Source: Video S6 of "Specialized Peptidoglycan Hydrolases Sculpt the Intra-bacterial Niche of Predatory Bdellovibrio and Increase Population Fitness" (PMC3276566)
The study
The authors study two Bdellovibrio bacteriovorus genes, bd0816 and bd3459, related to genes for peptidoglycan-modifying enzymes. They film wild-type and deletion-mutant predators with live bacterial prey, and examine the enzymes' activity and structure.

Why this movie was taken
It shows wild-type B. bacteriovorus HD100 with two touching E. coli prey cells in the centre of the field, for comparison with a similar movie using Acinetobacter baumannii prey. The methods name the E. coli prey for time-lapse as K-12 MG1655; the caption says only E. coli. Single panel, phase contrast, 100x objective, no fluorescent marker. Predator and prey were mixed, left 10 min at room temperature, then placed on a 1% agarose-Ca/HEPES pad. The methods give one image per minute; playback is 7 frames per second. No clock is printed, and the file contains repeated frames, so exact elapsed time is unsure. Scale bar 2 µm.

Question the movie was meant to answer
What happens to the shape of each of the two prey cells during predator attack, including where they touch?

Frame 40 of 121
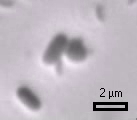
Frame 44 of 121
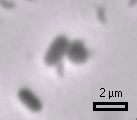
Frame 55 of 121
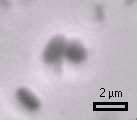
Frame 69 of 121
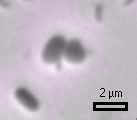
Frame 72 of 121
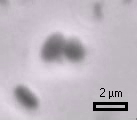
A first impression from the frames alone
The second prey widens and shortens while its predator is still fully outside. Seen: the rod broadens and its outer flank becomes convex over frames 44-54, while the flank predator still projects at full length and the unattacked rod keeps its shape in the same sharp images. The predator shortens only by frame 69 and is gone by about frames 72-80. Known: Bd0816 and Bd3459 cut prey cross-links and are needed for normal rounding. Inference: wall-cutting enzyme reaches the prey periplasm through the attachment or pore site before the body enters, so rounding is not caused by the volume of the entering predator. Two alternatives are a hidden predator already inside, or enzyme leaking from the neighbouring bdelloplast, since the two cells touch.

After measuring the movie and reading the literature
Prey begins rounding before its predator enters
An E. coli cell under attack by Bdellovibrio starts to widen and shorten several minutes before the attached predator visibly moves inside, an order of events that the authors of this study already measured and reported.

When Bdellovibrio attacks a rod-shaped bacterium it turns it into a rounded chamber, the bdelloplast, and lives inside. The first reader saw the second prey of Video S6 start rounding while its predator was still outside. In this one cell, that is what the pixels show. What cannot be tested here is why: neither enzyme, pore nor membrane crossing is visible in phase contrast.

The file repeats each image three or four times, so frames convert to about one image per minute. In focus-matched images the attacked rod goes from 1.75 x 0.91 um (frame 21) to 1.64 x 0.99 (43) and 1.47 x 1.17 (71), while the unattacked rod keeps its size. The outer flank, away from contact and predator, bulges from 0.06 um at frame 43 to 0.10 at frame 53. The predator's tip holds within about 0.06 um over frames 43-61, is clearly drawn in at frame 68 and gone by 75. The lead is about 4-6 minutes. Onset is soft: by the flank alone it falls nearer frames 46-53, and frames 55-66 are blurred.

The same order was measured in the wild-type prey of S1 and S2, and seen by eye in S5: 3 of 3 further movies. In S2, A. baumannii widens from 0.89 to 1.39 um while the predator tip stays put, though it does not shorten. In S1 the tip drifts one to one and a half pixels early, so S1 is weaker. Neither the S1 nor the S2 prey touches another cell, so leakage from a neighbour is not needed, though it could add something in S6. In the one double-mutant movie, S3, the prey stays rod-like, with only slight late widening.

The best account is that wall-cutting enzyme acts before the body passes in. That is inferred from the genetics, not seen.

None of this is new. The source paper measured it in 50 E. coli invasions: rounding starts on average 2.3 minutes before entry, and wild-type predators never entered first; Figure 3C shows it, and Figures 2 and S1 show rounding largely lost in the double mutant. The paper leaves the secretion route open. Later work shows prey rounding by predators that fail to enter (PMC4686830) and rounded empty prey (PMC11003981).

The only remainder is a lead longer than the published mean in one cell, measured by a different method. The observation is real and already reported, so interest is low.

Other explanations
(1) The predator's nose is already partly in, unresolved: about 7%. For: 0.058 um pixels, soft frames 55-66, 1-1.5 px drift in S1. Against: S6 tip constant within about 0.06 um over frames 43-61, and the S2 tip is fixed while width rises by about half. (2) Enzyme leaking from the touching bdelloplast: about 4%. For: contact exists and the neighbour rounded first. Against: prey in S1 and S2 with no touching neighbour do the same; in S5 the other cell beside the invaded cell stays a rod (by eye, A. baumannii). An added contribution here cannot be excluded. (3) A hidden predator already inside the left prey: about 3%. For: phase contrast cannot show it, and the movie starts after mixing. Against: only one attached predator is seen on it, and S1 and S2 behave alike. Cannot be tested without a label. (4) Focus, drift or repeated frames: about 1%; focus-matched frames and the control rod speak against it.

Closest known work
PMC3276566 (opened; nearest): same event, predator and prey, N=50, mean lead 2.3 min against about 4-6 min in one cell here; only the touching neighbour differs. PMC4686830 (opened in passages): bd3460-deleted, host-independent predators cannot enter, yet prey rounds. PMC11003981 (opened in passages): with bd0875 deleted, 10.1% of bdelloplasts are rounded, dead and empty. PMC4876506 (opened in passages): restates Bd3459/Bd0816 cause rounding; no timing. PMC10225642 (opened in passages): nothing on this timing found. PMC10127604 (abstract only): another secreted enzyme affects prey shape. Left as new: nothing beyond one more example.

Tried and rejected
First segmentation mixed the two cells and was discarded. The first S1/S3 script returned no cells because of a wrong filter (pictures only); both were redone. Full perpendicular widths in a check run into the neighbour or lose the upper end, so only the outer edge was used. Defocus, drift and repeated frames were checked and do not explain the change. Neighbour leakage was tested with prey that touch no other cell. S5 was judged by eye only.

